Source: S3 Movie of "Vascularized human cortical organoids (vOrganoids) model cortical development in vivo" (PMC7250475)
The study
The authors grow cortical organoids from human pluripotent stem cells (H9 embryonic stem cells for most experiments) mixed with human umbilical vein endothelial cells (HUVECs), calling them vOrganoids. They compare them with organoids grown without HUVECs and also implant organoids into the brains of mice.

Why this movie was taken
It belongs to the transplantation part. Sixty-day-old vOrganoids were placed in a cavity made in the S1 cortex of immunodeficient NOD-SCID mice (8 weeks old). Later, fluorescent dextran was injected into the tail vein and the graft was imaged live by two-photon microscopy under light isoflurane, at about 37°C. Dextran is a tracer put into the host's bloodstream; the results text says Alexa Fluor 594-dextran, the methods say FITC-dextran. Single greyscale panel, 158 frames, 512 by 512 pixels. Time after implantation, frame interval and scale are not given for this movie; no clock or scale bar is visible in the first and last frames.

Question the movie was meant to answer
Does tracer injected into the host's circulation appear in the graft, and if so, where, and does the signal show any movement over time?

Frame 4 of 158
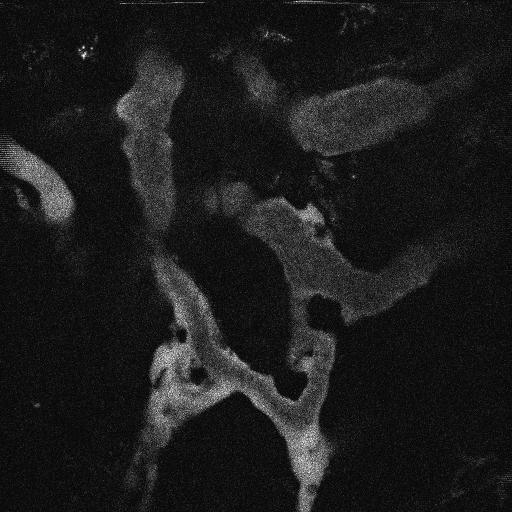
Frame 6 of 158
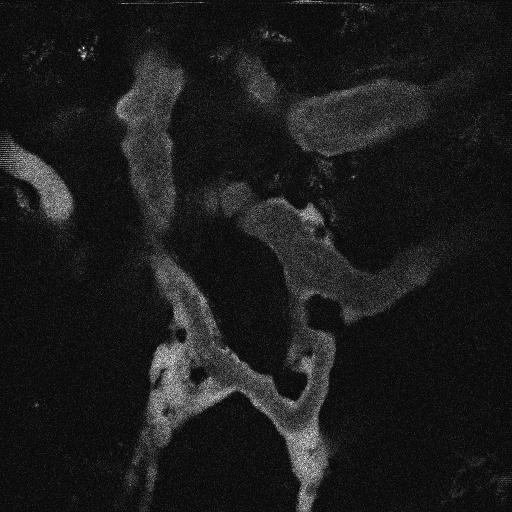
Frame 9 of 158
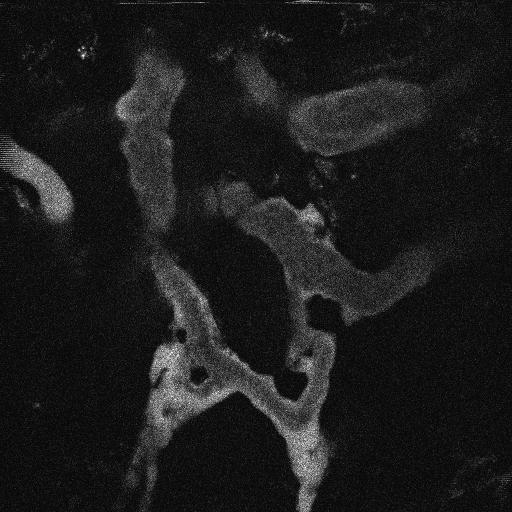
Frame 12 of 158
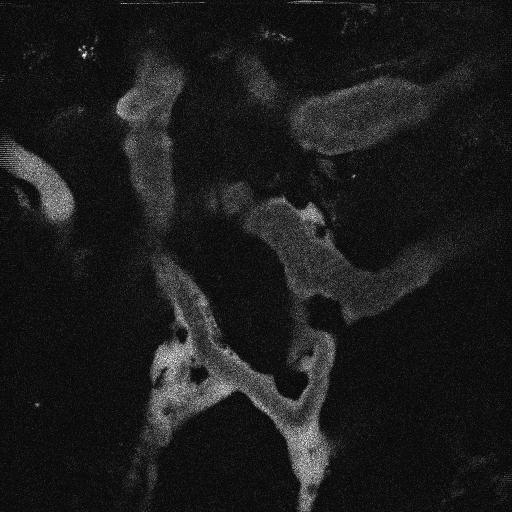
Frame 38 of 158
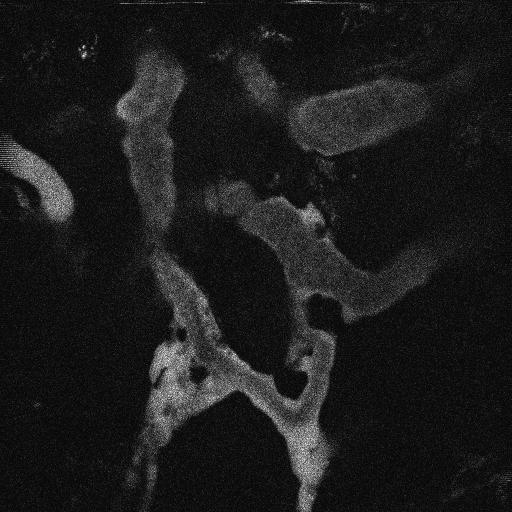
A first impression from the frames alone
Red cells jam briefly in one arm of a split stream while the other arm keeps flowing. Seen: dark bodies gather beneath the island and on its pocket side around frames 18-26 (clear at frame 23), while the junction side fills with plasma, seen as a sustained bright block in the kymograph at about the same time. The path is clear by frame 27 and dim blood returns by frame 32. Notes made from the full frames put the bodies at about a quarter of the usual speed while the main core kept moving. Known: branches with a small driving pressure are prone to transient slowing and stalls. Inference: red cells or a white cell caught at the narrow outlet, or the pressure difference across the island fell. A graft loop that stalls and restarts on its own would mean unsteady local perfusion behind an apparently filled lumen.

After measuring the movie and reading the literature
One small side channel nearly stalls, then restarts
Once in a 158-frame movie reported to show a graft vessel, blood cells going round one side of a small island slowed about seven-fold for about eight frames and then moved on, while the wider channel on the other side kept its speed; the cause was not tested.

First, what could not be tested or came out against the reading. This is one event in one movie, with no cell labels, frame interval, scale or host comparison, and nothing in the movie proves the vessel lies in the graft. The test of cause was not favourable: the outlet neck becomes dark at frame 20, but the step from 19 to 20 is already slow, and steps had fallen from 15 to 11 px/frame just before. So a plug is likely but not shown.

What is seen is firm. A fixed island splits the stream. The wide arm runs up the diagonal channel; the narrow arm passes beneath the island, up its far side and out through a tight neck. Both run the same way, at about 58 and 17 px/frame. In frames 19-26 the narrow arm drops to 2 px/frame (bootstrap 1-3), about one seventh, and dark bodies become sharp enough to follow. Of 21 separate eight-frame windows, this one is slow and the other 20 read 11-22 px/frame, some of them weakly. The wide arm over the same frames reads 66 px/frame (62-88), with no support for any speed at or below 30. The reader's own refutation test is therefore passed. Plasma builds at the junction to its six brightest frames of the movie, and the diagonal brightens. The reader's 'quarter of the usual speed' should be about a seventh, and it is a creep, not a halt.

Motion is not the explanation: 15 brief whole-field movements recur, only one lies in the slow run, and it follows the onset. The island stays put.

The leading explanation is cells partly plugging the outlet (about 55%): a dark slug arrives near the neck as flow slows, the neck is dark in all 7 frames 20-26, and it clears when flow returns. But slow cells look darker, and a local fall in driving pressure or a block out of plane (about 35%) would look much the same.

The paper calls the flow 'steady' and says its volume could not be measured precisely from these videos. Fig 4 and S4 Fig do not plot flow; Fig 4E shows a small gap in a stained graft vessel, an island-like form without flow. The event is unreported, but brief stalls are well known in mouse cortical capillaries and red cells slow at vessel splits. Two searches found none described in grafts. What is new is one instance, with the parallel arm as its own control.

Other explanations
1. Driving pressure across the island fell without a plug at this neck, or a block lay out of plane: about 35%. For: the side path is the slow arm; slowing does not follow neck darkening. Against: main-core speed is not lowered; the neck clears when flow returns. Needs pressure, out-of-plane imaging or cell labels; cannot be run here.
2. Red cells lingering at the island edge without obstruction: about 7%. Lingering at bifurcations is known in vivo (PMC13351919). Against: the whole train slowed, not only cells at an apex.
3. Breathing or movement artefact: about 2%. 1 of 15 motion frames falls in the event, after onset; windows at the other 14 do not reach 5 px/frame or less.
4. Fixed wall structures briefly in focus, noise or repeated frames: about 1%. The bodies travel 1-5 px/frame and leave; island and hole unchanged.

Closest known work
Nearest: PMC10495839 (opened): brief capillary stalls in mouse cortex by two-photon, most under 8 s, 13% of capillaries in younger mice. Same: a transient self-resolving stall in one segment. Differs: native cortex, stall means cells unmoved between frames; here a creep in a branch around an island in a reported graft, with the parallel arm measured together.
PMC13351919 (opened): red cells linger at bifurcations in a window chamber; single cells, not a whole path.
PMC8669669 (opened, passages): flow around tissue islands in chick membrane; no transient stalls in the passages read.
PMC9792589 (opened, passages): two-photon of vessels in cortical organoid grafts; structure only in those passages.
PMC13367743 (opened, passages): organoid grafts; perfusion imaging left to future work.
Abstract only: PMC12340613, PMC4913314 and PMC2033835.
Left as new: one instance in a reported organoid graft, with the parallel arm as internal control.

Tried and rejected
Eddy around the island: both arms run from the junction toward the diagonal. Motion as the cause: 15 motion frames, one in the event. Island movement: centroid within 0.6 px, area within 1 SD. Segmentation of single bodies failed, so no cell count or size is claimed. Plug-before-slowing: tested and not supported at the resolution of one frame. Main-core slowing: tested and excluded at the claimed factor. Not possible here: cell labels, host cortex comparison, depth, real time. If the 10.5-frame motion is breathing, the event is shorter than one breath; breathing and aliasing are not verified, so no seconds are claimed.

